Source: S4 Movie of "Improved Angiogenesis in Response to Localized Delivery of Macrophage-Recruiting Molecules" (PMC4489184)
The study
The authors implant polyethylene glycol diacrylate hydrogel discs that release growth factors into a pocket in the mouse cornea, which normally has no vessels. They use fluorescent reporter mice and imaging in living animals to study new vessel growth from the limbus toward the gel, and which other cell types might take part in it.

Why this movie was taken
It is part of the live imaging of macrophages and growing vessels together. An anaesthetised Csf1r-EGFP+/tg; Flk1-myr::mCherry+/tg mouse was filmed by confocal microscopy at the angiogenic front, 4 days after implantation of a gel releasing PDGFBB and FGF2. Csf1r-EGFP (green) marks phagocytes, which the paper treats as macrophages; Flk1-myr::mCherry (shown magenta) marks endothelial cell membranes, so vessel sprouts and their filopodia. Single panel; one frame every 60 s for 1 h 10 min, 71 frames. The clock is in h:mm:ss and starts at the beginning of filming. Scale bar 20 µm.

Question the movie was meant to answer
How do macrophages and endothelial sprouts at the angiogenic front behave over about an hour, and what contact, if any, is there between them?

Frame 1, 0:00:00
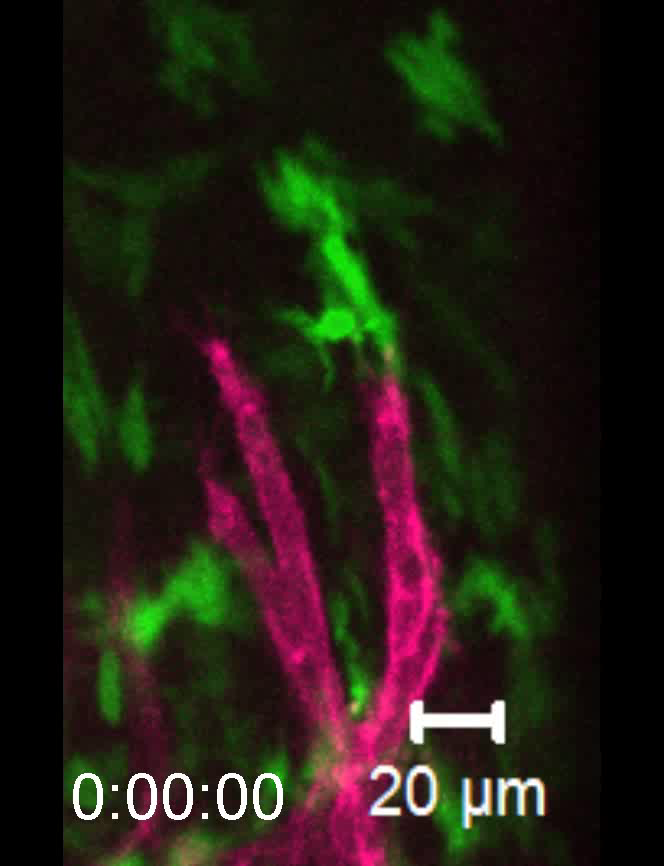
At day 4 the normally vessel-free corneal stroma is being invaded by sprouts drawn from the limbus by the PDGFBB- and FGF2-releasing gel. In sprouting generally, a tip cell explores with filopodia while stalk cells behind it extend the vessel and later form its lumen. Macrophages, recruited to such tissue, can secrete growth factors, clear matrix and, in other systems such as developing mouse hindbrain, bridge neighbouring tip cells. The filming asks whether they do anything comparable here, or simply share the space.

The endothelium already forms a fork: two sprouts, each roughly 80–90 µm long, diverge from a common base, and the left one carries a shorter side branch. Flk1-myr::mCherry outlines membranes around dark ovals in the right sprout, probably nuclei or pieces of lumen. The left tip tapers into faint extensions, probably filopodia, with no bright macrophage on it. The right tip instead meets strongly Csf1r-EGFP-positive cells, at least one with thin processes reaching back toward it; the signals overlap there, suggesting contact, although depth blur could mimic it. Another phagocyte process lies in the crotch of the fork, and dimmer phagocytes, many probably out of focus, surround and precede the vessels. One frame cannot show whether either cell type is moving or leading.

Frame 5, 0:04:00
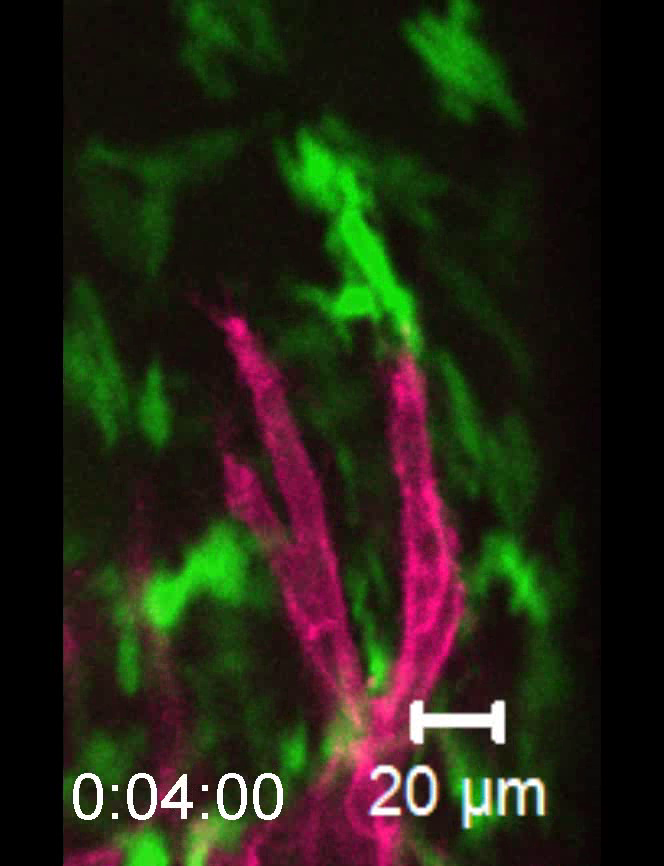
Neither sprouts nor phagocytes have measurably advanced in these four minutes. The whole field, vessels and phagocytes alike, shifts together by about 6–7 µm, and the focus briefly slips at 0:03:00, so this is probably movement of the living eye. Sprout elongation in other tissues is typically micrometres to tens of micrometres per hour, so little net growth would be expected yet.

The right tip and its Csf1r-EGFP-bright neighbour keep their overlap throughout, even as the tissue moves. That makes a chance passing encounter less likely, but does not prove membrane contact or adhesion. The phagocyte's side arm stays extended; the thin process hanging below it is visible through 0:03:00 and now looks shorter and fainter, which could be retraction or a change of focal plane. The left tip still bears fine Flk1-myr::mCherry extensions, probably filopodia, with no bright phagocyte on it, so a persistent bright phagocyte partner is not evident at every tip.

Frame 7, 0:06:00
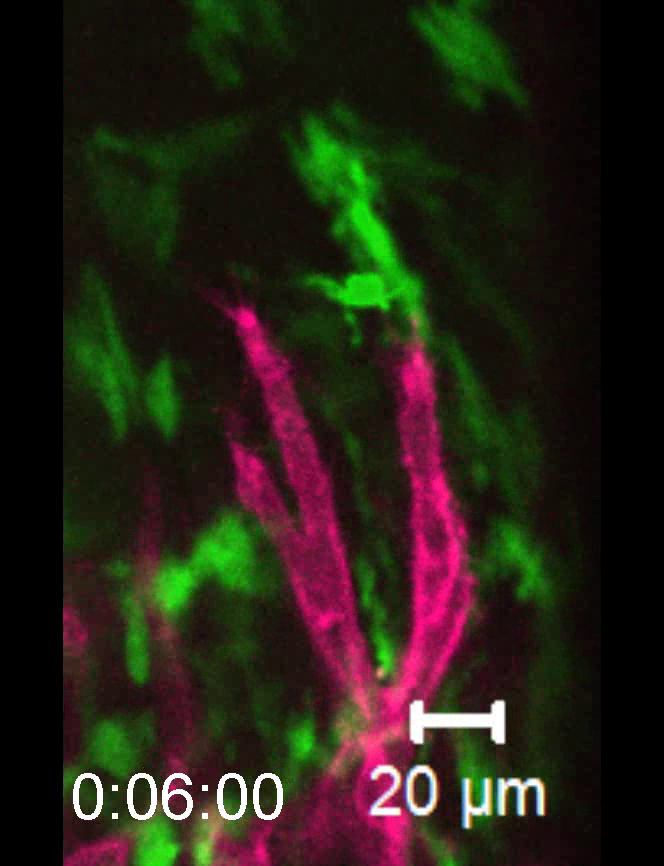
The sprouts still show no net growth, since both tips shift by about 3 µm together with their bases and the surrounding phagocytes. What changes is how clearly the cells at the right tip can be told apart. The supposed side arm now looks like a separate phagocyte: a compact Csf1r-EGFP-bright body with a branched process toward the left sprout, a short one touching or crossing the elongated phagocyte, and a thin beaded one hanging downward. That hanging process is distinct again, so its earlier fading was more likely a change of focus than retraction. The elongated neighbour dims as this cell sharpens, which also fits a small focal shift, though real rounding up cannot be excluded.

The right sprout ends in a faint, narrow Flk1-myr::mCherry extension that runs into the elongated phagocyte's signal, so any contact is probably through fine processes. The left tip keeps its filopodia; the compact phagocyte's process points toward it but does not visibly reach it.

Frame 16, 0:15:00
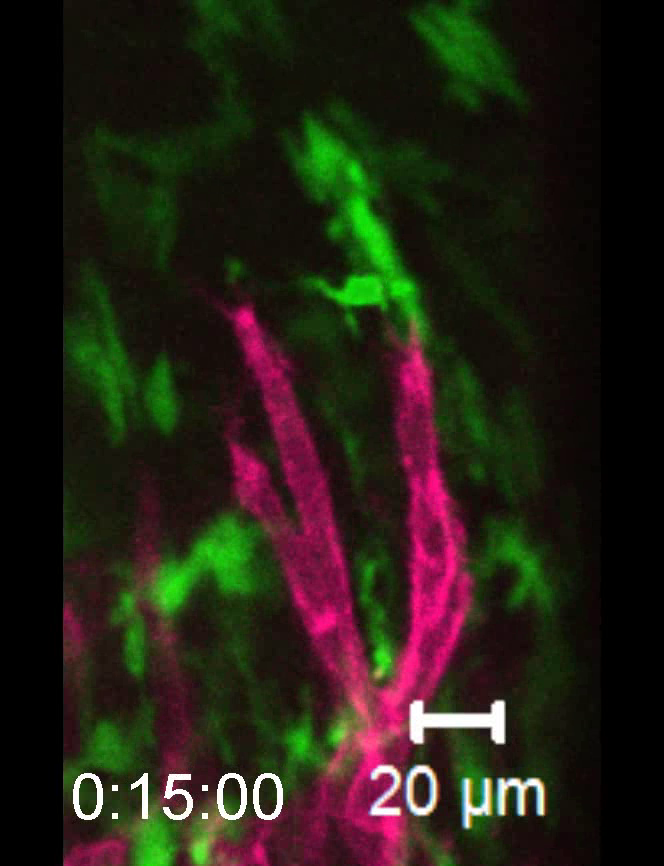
The phagocytes are remodelling their processes while staying in place, and the sprouts hold their length: both tips keep the same distance from the fork, give or take a micrometre or two. The phagocyte in the crotch shows this best. Its single wavy process becomes a small loop over several minutes and remains looped, with the sprouts beside it in focus, so focus alone is a poor explanation. Such reshaping, probably actin-driven, would let it sample matrix and vessel surface without migrating.

The compact phagocyte's body stays at the right tip. Its hanging process is still clear at 0:12:00 but short by 0:15:00, probably retraction, though it has faded and returned before. Toward the left sprout, a faint thread now extends beyond its arm, and a small Csf1r-EGFP spot just ahead of the left tip has become clearer. This could be the beginning of a bridge between the two tips, but the link is incomplete and the spot may belong to another cell.

The right tip's fine extensions still overlap the elongated phagocyte, so that association has outlasted fifteen minutes without measurable elongation.

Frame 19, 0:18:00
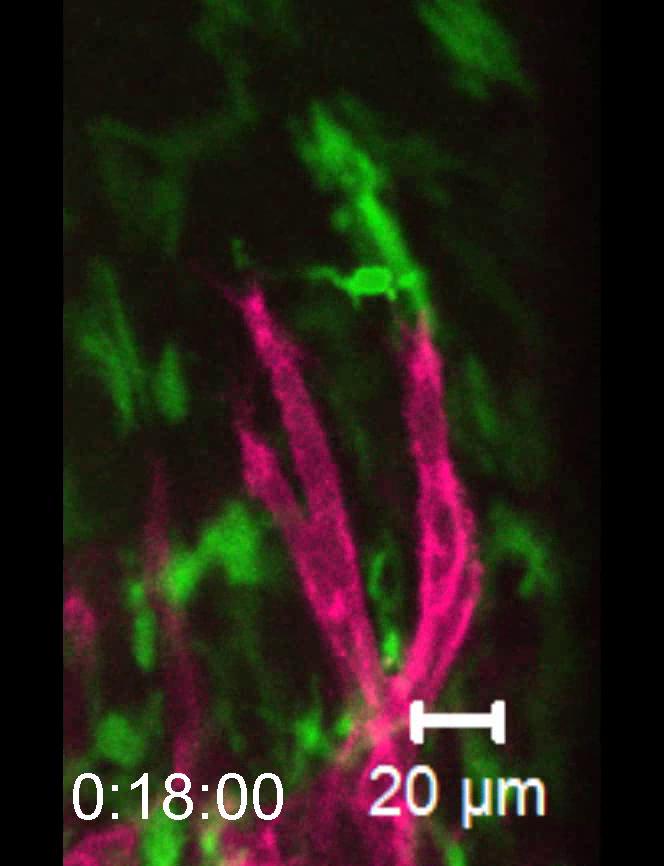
The compact phagocyte is reshaping its processes while its body stays beside the right sprout tip. Its hanging process persists at 0:16:00, then is reduced to a stub of a few micrometres at 0:17:00 and 0:18:00, with a second stub on the side nearer the elongated phagocyte. Because the cell body remains sharp, this favours real retraction over loss of focus, probably by actin turnover.

Its arm toward the left sprout is not withdrawn. The faint thread beyond it persists in every frame and now ends close to the left tip's filopodia, while the Csf1r-EGFP spot ahead of that tip looks like a short upright streak. The cell may be keeping one process while losing another, but a gap remains, so a bridge between the sprouts is still a guess.

Neither sprout clearly elongates, since the whole tissue shifts by about 3–4 µm. The right tip still overlaps the elongated phagocyte, and the looped phagocyte keeps its shape in the crotch.

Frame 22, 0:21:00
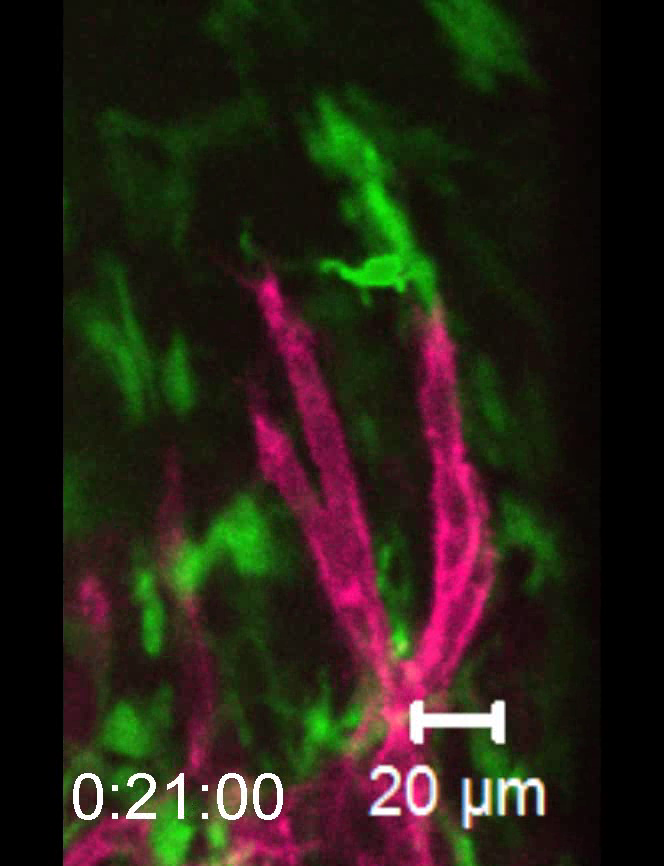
The compact phagocyte is changing shape while staying beside the right sprout tip. Its rounded body spreads into a tapered form over these three minutes, and the base of its arm toward the left sprout thickens, as if cytoplasm were flowing into it. The arm's end keeps its distance from the left tip, so this is probably local actin-driven spreading rather than migration. On the opposite side the cell now merges in outline with the elongated phagocyte, though overlap in depth could look the same. The short stubs beneath it persist, one slightly longer by 0:21:00, so process turnover continues.

The faint Csf1r-EGFP thread still runs toward the left tip, and the streak ahead of that tip now curves down close to its filopodia. Contact there has become more plausible, but a continuous bridge is still not resolved.

The main shafts of both sprouts keep their length as the tissue shifts by about 4–5 µm. The right tip's narrow leading extension, however, is receding: its Flk1-myr::mCherry signal is about half what it was at the start and its end lies roughly 2–3 µm farther back, while the overlapping phagocyte signal has hardly changed. The tip cell is probably drawing in this process, although a small focal change could contribute.

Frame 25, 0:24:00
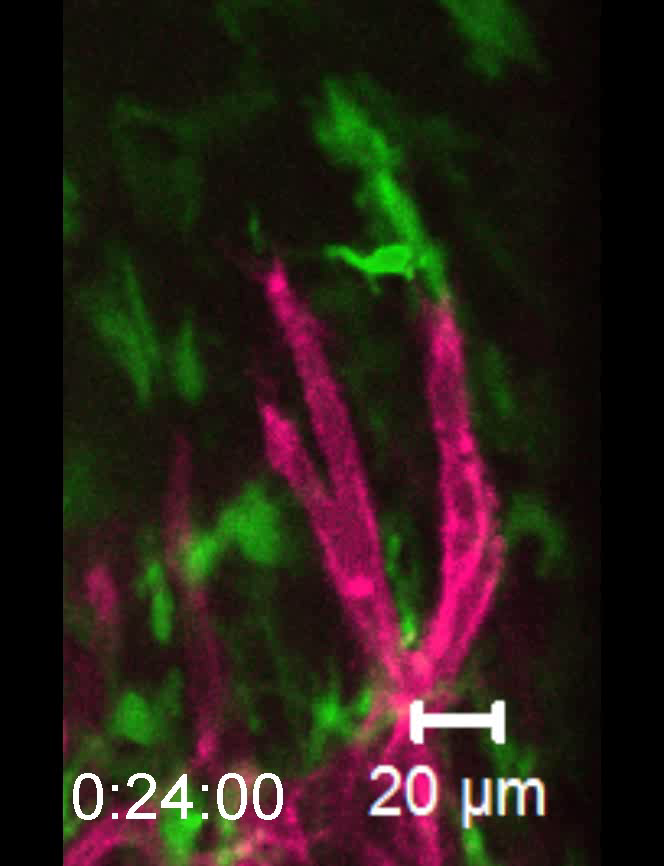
The phagocytes keep reworking their processes around vessels that are not measurably lengthening. Both sprout tips and the landmarks along their stalks move together by about 3 µm, so this is tissue motion rather than growth.

The compact phagocyte holds its place at the right tip. Its body and the base of its arm remain tapered, and the arm reaches no farther toward the left sprout, so the spreading seen earlier has not become migration. A narrow dark notch now separates much of its body from the elongated phagocyte, so their apparent merging was probably close apposition or overlap in depth, not fusion. The right tip still overlaps the elongated cell.

At the left tip, the Csf1r-EGFP streak is again short and upright, and its lower end no longer clearly meets the filopodia. The faint thread toward it persists, but the case for contact is weaker. In the crotch, the loop stays open through 0:23:00, then looks narrower and more strand-like, through either collapse or a small focal shift.

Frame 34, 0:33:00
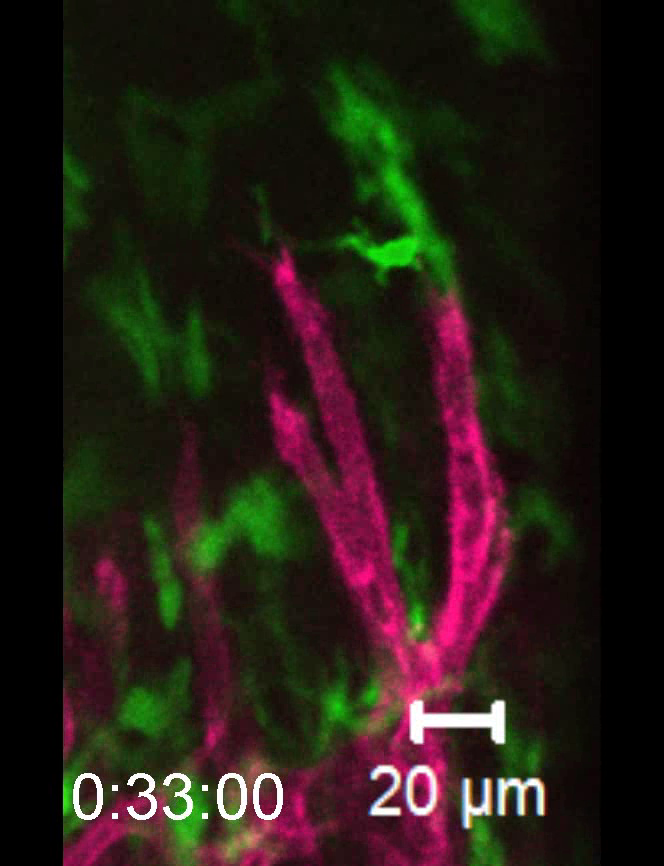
The compact phagocyte keeps probing from a nearly fixed position beside the right tip, and the case for a link to the left sprout has strengthened. Its Csf1r-EGFP-positive thread grows more distinct and beaded, nearly meeting the curved lower end of the streak ahead of the left tip around 0:26:00 and 0:30:00. By 0:33:00 it runs almost to the base of that tip's filopodia. A single long process probably spans most of the space between the sprouts, so my earlier weakening of the contact case now looks too cautious, although membrane contact is still unresolved.

The thicker arm becomes shorter and forked at its end. Beneath the body, a small branched protrusion extends by 0:30:00 to 0:32:00 and is reduced again at 0:33:00, which fits rapid actin-driven extension and withdrawal.

The left tip's filopodia persist. After allowing for a shared shift of about 3 µm, the left sprout and its side branch change by less than about a micrometre here, but since the start they are roughly 1–2 µm longer, so growth may be under way near the limit of measurement. The right tip's narrow extension is now largely withdrawn, leaving a blunter end that still overlaps the elongated phagocyte's dimmer lower end.

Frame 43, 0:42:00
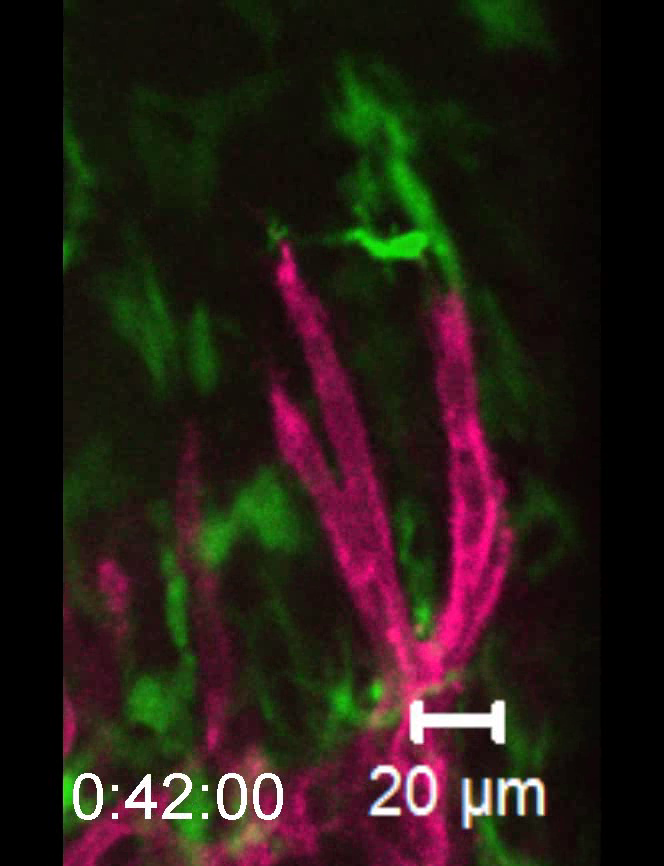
The compact phagocyte now appears to span the space between the two sprout tips. From about 0:34:00 its Csf1r-EGFP-positive thread meets the foot of the streak ahead of the left tip, and it holds that line for the rest of the interval, so the gap I kept reporting has largely closed. By 0:42:00 the streak has shortened into a small tuft against the left tip's filopodia. It may be the thread's own branched end, pulling in and settling there, or part of another cell. This resembles the macrophage bridging described in mouse hindbrain (PMC4678116), but adhesion is unproven.

The sprout contributes to this meeting. The thread stays at nearly the same place in the tissue while the left tip advances about 1–1.5 µm, to the thread's level. The right sprout does not lengthen, and no sprouts fuse.

The compact cell's body smooths and lengthens along the thread's axis and loses most of its lower stubs, as if polarising along this process. A strand from the elongated phagocyte also descends to its arm, enclosing a dark gap.

Near the dimmer vessel, another phagocyte, elongated and bright, extends a thin tail several micrometres toward the limbus, approaching its rounder neighbour.

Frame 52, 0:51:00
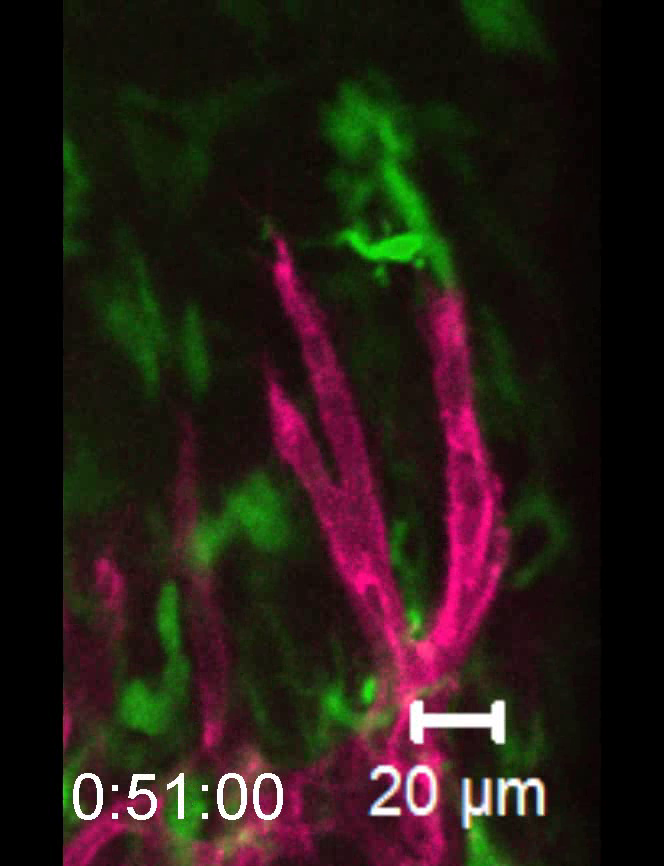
The compact phagocyte keeps its long process toward the left sprout while it resumes probing elsewhere, so the polarisation I suggested at 0:42:00 was at most temporary. Its body stays beside the right tip, but by 0:51:00 its arm is again forked and short knobbed protrusions have returned beneath it, consistent with renewed local actin-driven extension. The thread toward the left tip remains traceable, though fainter at the end. The Csf1r-EGFP tuft there has dwindled while fine Flk1-myr::mCherry filopodia still project past it, so any bridge looks tenuous and need not be adhesive.

The left sprout and its side branch creep forward by about another micrometre each, which makes them roughly 3 µm longer than at the start. The side branch's tip is now more pointed and carries a straight filopodium. The right sprout does not lengthen and keeps its elongated partner.

In the lower left stalk, a bright patch of endothelial membrane takes the form of an arch over a darker slit. A shifting nucleus, cell-border rearrangement or early lumen could do this, but the mCherry signal of all vessels brightens by about a tenth from 0:46:00 to 0:50:00, so part of the sharpening is imaging.

Near the dimmer vessel, the tailed phagocyte draws its far end down and now looks continuous with its rounder neighbour. It is probably moving toward that cell, although overlap in depth could look the same.

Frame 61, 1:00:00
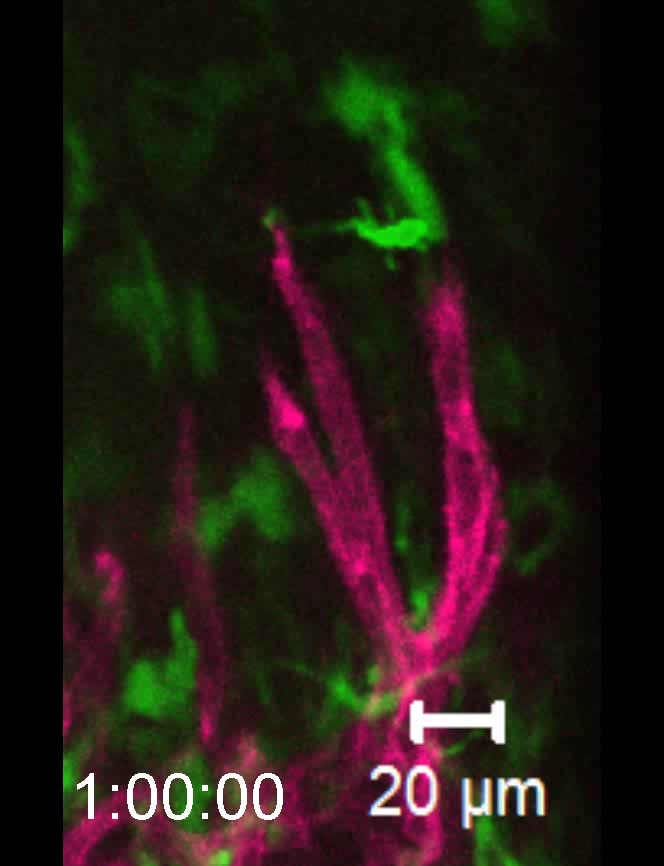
The elongated phagocyte appears to let go of the right sprout tip, the longest-lived association in this movie. Its lower end still overlaps the tip at 0:52:00, thins by 0:54:00 and stops level with the compact phagocyte from about 0:56:00, leaving a gap of roughly 8 µm crossed only by faint Csf1r-EGFP signal. The compact cell stays sharp, so real retraction is likelier than focus loss, and the contact was probably reversible rather than a fixed attachment. The right tip neither advances nor retreats as it leaves; its own fine extension had shortened some 25 minutes earlier.

The compact phagocyte keeps its straight thread to the left tip, where a small tuft persists. It loses its lower stubs by 0:56:00, then raises short protrusions mainly on its upper side, so probing continues around one stable process.

The left tip advances about another micrometre. In the side branch, a patch of membrane signal just behind the tip brightens abruptly at about 0:59:00 while neighbouring vessel does not, suggesting folded or crowded membrane, perhaps as a cell shifts forward. The arch in the left stalk loses contrast, weakening the lumen reading.

Near the dimmer vessel, the tailed phagocyte shortens by about 9 µm into its rounder neighbour from 0:56:00 to 1:00:00. It was a separate bright body for most of the movie, so one cell moving onto another is at least as likely as one cell drawing in a process.

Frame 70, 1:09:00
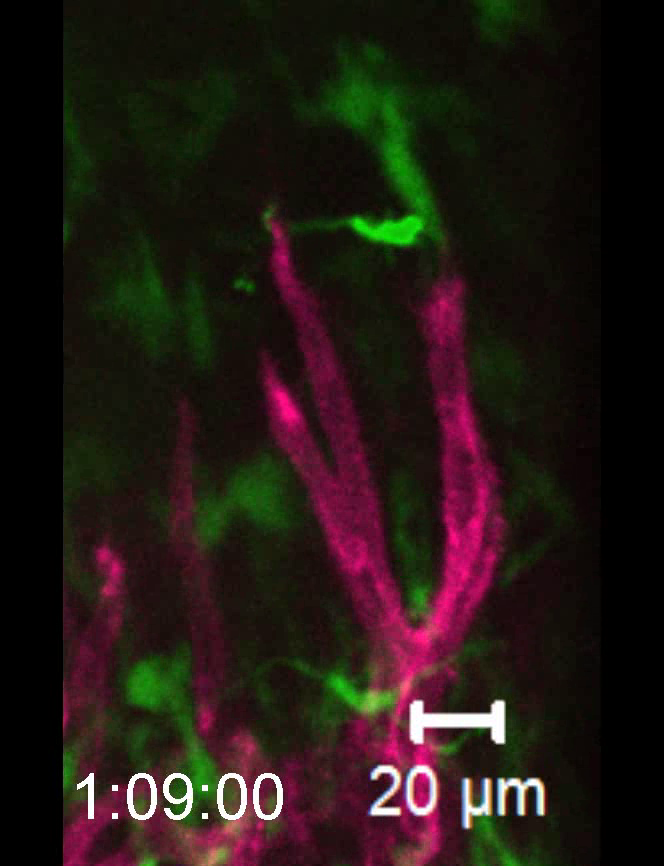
The phagocytes are simplifying and redirecting their processes while the left sprout keeps advancing slowly. The compact phagocyte withdraws most of its short protrusions by 1:04:00, becoming a smooth spindle whose one long Csf1r-EGFP process still runs to the left sprout. This revives the polarised state seen at 0:42:00. The process holds its position in the tissue, whereas the left tip gains about 1–1.5 µm and now reaches slightly past it; the process meets the sprout's flank just behind the tip, where the small tuft sits. Adhesion remains unproven.

A small, bright Csf1r-EGFP fragment appears beside the left sprout at about 1:05:00 to 1:06:00 and stays. It may be a phagocyte process entering the focal plane.

Near the dimmer vessel, the merged phagocytes lose their upright extension by 1:02:00; from about 1:05:00 a tail of nearly 20 µm runs toward the limbus. The cell that moved in may be continuing past its neighbour, or one cell may be extending a new process. The phagocyte at the fork's base also smooths into an arc with a fine process reaching away from the sprout.

The elongated phagocyte dims, leaving only faint signal toward the right tip, so renewed contact is uncertain. Over this hour the left sprout has lengthened by about 4–6 µm and its side branch by about 3 µm, while the right sprout has not, and no fusion is seen.

